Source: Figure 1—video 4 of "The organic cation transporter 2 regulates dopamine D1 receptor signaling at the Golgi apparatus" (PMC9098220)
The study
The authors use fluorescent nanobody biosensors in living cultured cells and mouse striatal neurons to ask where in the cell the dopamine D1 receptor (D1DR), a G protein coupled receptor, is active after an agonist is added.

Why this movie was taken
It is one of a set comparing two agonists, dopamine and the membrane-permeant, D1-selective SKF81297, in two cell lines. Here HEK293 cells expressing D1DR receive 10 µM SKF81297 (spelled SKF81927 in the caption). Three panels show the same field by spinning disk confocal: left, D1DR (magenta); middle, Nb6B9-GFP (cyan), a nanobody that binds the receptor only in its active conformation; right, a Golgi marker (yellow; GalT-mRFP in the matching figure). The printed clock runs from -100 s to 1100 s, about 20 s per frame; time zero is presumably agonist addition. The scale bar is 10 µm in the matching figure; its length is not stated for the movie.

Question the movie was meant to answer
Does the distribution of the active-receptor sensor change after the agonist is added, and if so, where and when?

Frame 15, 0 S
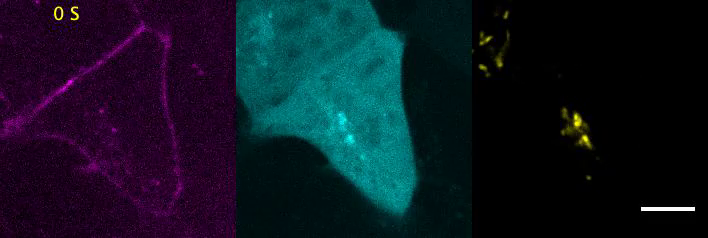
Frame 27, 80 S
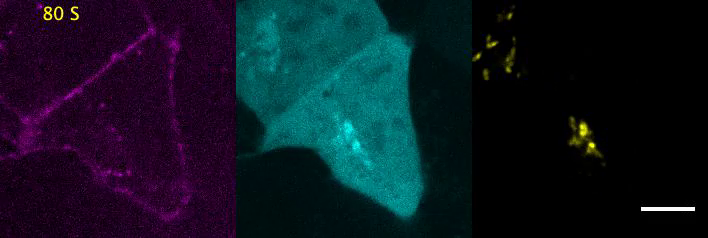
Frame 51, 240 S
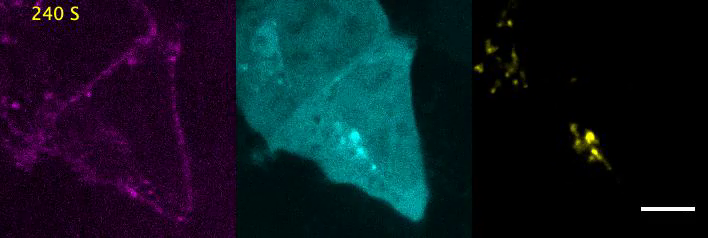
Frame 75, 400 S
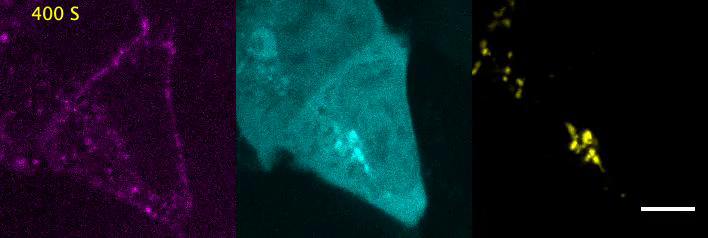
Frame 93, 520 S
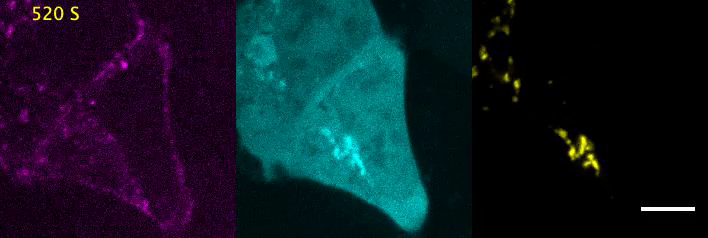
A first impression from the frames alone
Sensor is concentrated at the end of a Golgi extension where the Golgi enzyme marker is faint. Seen: from 160 to about 300 s Nb6B9-GFP forms a discrete bright spot at the far end of a thin Golgi-marked extension, while the marker there is only a dim thread or dot. Elsewhere sensor brightness roughly follows marker brightness, so the sensor-to-marker ratio looks highest at this tip. By about 380 s it merges into a continuous strand. Established: cargo is sorted away from resident Golgi enzymes into tubules and carriers at the trans-Golgi network. Inference: active D1DR may be sorted into an export domain that excludes GalT, so activation could mark receptor on its way out rather than receptor spread evenly over the stack. Low marker signal also argues against bleed-through. A thicker tip or out-of-focus tubule could mimic this.

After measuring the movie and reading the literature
Active-receptor sensor spot at one Golgi tip
In one cell given a dopamine-receptor drug, the sensor for active receptor forms a small spot at the end of a thin Golgi strand that carries little Golgi enzyme marker, so sensor and marker are not evenly mixed there; nothing shows that the receptor is leaving the Golgi.

The deciding tests, a TGN marker, an internal D1DR label, z-stacks and an inert Golgi-GFP, are not in these files. What follows is one spot in one cell, and none of the 4 other movies opened repeats it cleanly.

When a membrane-permeant D1 agonist reaches this HEK293 cell, the active-receptor nanobody gathers on the Golgi. It does not follow the Golgi enzyme marker GalT everywhere. A thin strand runs from the main Golgi toward the narrow cell tip, and the sensor forms a compact spot at its end, where GalT is dim.

The spot is real: sensor excess 66-91 grey levels at 160-300 s, against 22 or less on faint marker dots before agonist. It is already there at 0 s, earlier than the first reader said.

The display is a hazard: marker black level is clipped and both channels saturate. Two comparisons largely escape this. In 18 of 22 exposures the tip has more sensor yet less GalT than every dimmer Golgi lobe. At 160-300 s the neck and tip have similar GalT (37-42 against 34), but sensor excess is about 30 against 94.

Several measurements go the other way. The main lobes hold as much or more sensor. The ratio profile itself does not peak at the tip, because clipped GalT inflates it in the early neck and beyond the tip. From 680 s the end has a sensor/GalT ratio of about 0.4, the same as the main Golgi, while total marker signal doubles, which may mean enzyme filling in, retraction or a focus change. D1DR signal near the tip is sometimes raised, so an adjoining endosome is not excluded. In HeLa cells, sensor-rich, marker-poor spots can precede agonist.

The best reading, at about 55%, is real unevenness within Golgi-linked membrane. Cause and mechanism are untested. Export is not shown: the spot stays for minutes, no departure was noticed by eye, and the strand shortens back, but 20 s sampling could miss carriers. Surface labelling leaves most of the Golgi receptor probably unseen, so more receptor cannot be told from more activation. Colour-dependent focus is the main rival.

The paper shows this cell at 0 and 2 min without marking the tip and measures mean sensor in a Golgi mask. The nearest known result opened is Gs activation by TSH receptor in a TGN extension; active opioid receptor at the TGN is also close. What remains new is a sensor/enzyme mismatch at one strand end for D1DR, in one cell: a modest lead.

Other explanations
1) Export domain on its way out (first reader): about 12%, a subset of the best explanation. For: tubule-like, GalT-poor. Against: present from the first usable exposure after agonist, stays over 400 s, no departure noticed by eye, strand shortens back. Not a real test: 20 s sampling would miss fast carriers, and no exit block was done.
2) Optics: GFP/RFP axial colour shift or out-of-focus marker at a thin tip: about 27%. For: single plane; total marker signal doubles from about 55,500 (60 s) to 124,000 (1100 s), suggesting focus or shape change. Against: the neck has equal GalT without the sensor excess, though a tilted strand could do this. Not testable without z-stacks.
3) Endosome or other vesicle with active D1DR touching the Golgi: about 15%. For: labelled receptor internalises; D1DR signal near the tip is above the control median in many exposures (for example 24.7 against 2.8 at 40 s, 46.9 against -0.4 at 360 s), though both are maxima over a search window; marker-poor sensor puncta exist in other movies. Against: the 160-300 s average D1DR image shows a gradient, not a clear punctum; a GalT dot accompanies the spot; present at 0 s.
4) Display scaling or bleed-through only: about 3%. Against: rank reversal, equal-marker comparison, and no comparable sensor at marker dots before agonist.

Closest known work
Nearest opened: PMC5585343 (passages). TSH receptor activates Gs in a retromer-coated extension of the TGN, with the nanobody Nb37 recruited to a subdomain of tubulovesicular structures. Same: active-state nanobody on part of a Golgi-linked structure. Different: receptor arrives by endocytosis; here the spot is present at 0 s.
PMC8208814 (passages): Nb39 recruited to delta opioid receptor in a TGN-38-stained region. Different receptor, region-level measurement, no enzyme-poor tip.
PMC6504898 (passages): cargo and Golgi residents occupy separate zones of one continuous cisterna in yeast; no GPCR.
PMC9098220 (source): Golgi recruitment of Nb6B9 in this cell, no sub-Golgi ratio.
Abstract openings only: PMC10928510 (TGN46 sorts cargo), PMC4091998 (Gβγ and Golgi tubules).
Left as new: only a sensor/GalT mismatch at one strand end for D1DR, in one cell.

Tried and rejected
Saturation and black clipping: present; rank order and equal-marker comparison survive, ratio profile does not. Misregistration: about 1 px, corrected. Channel time lag: rejected, spot stable over many exposures. Bleed-through: rejected, no comparable sensor at marker dots before agonist. Labelled D1DR endosome: not excluded. Search in other movies: first attempt printed nothing; the rerun recovered the known tip in the main movie, gave recurring unevenness but no clean agonist-induced tip, and was cut short for HeLa + dopamine. Neighbour cell: two or so marker-poor sensor dots at the cell border at 40 and 140 s, by eye, not quantified. Departure of carriers: looked for by eye only, not measured.

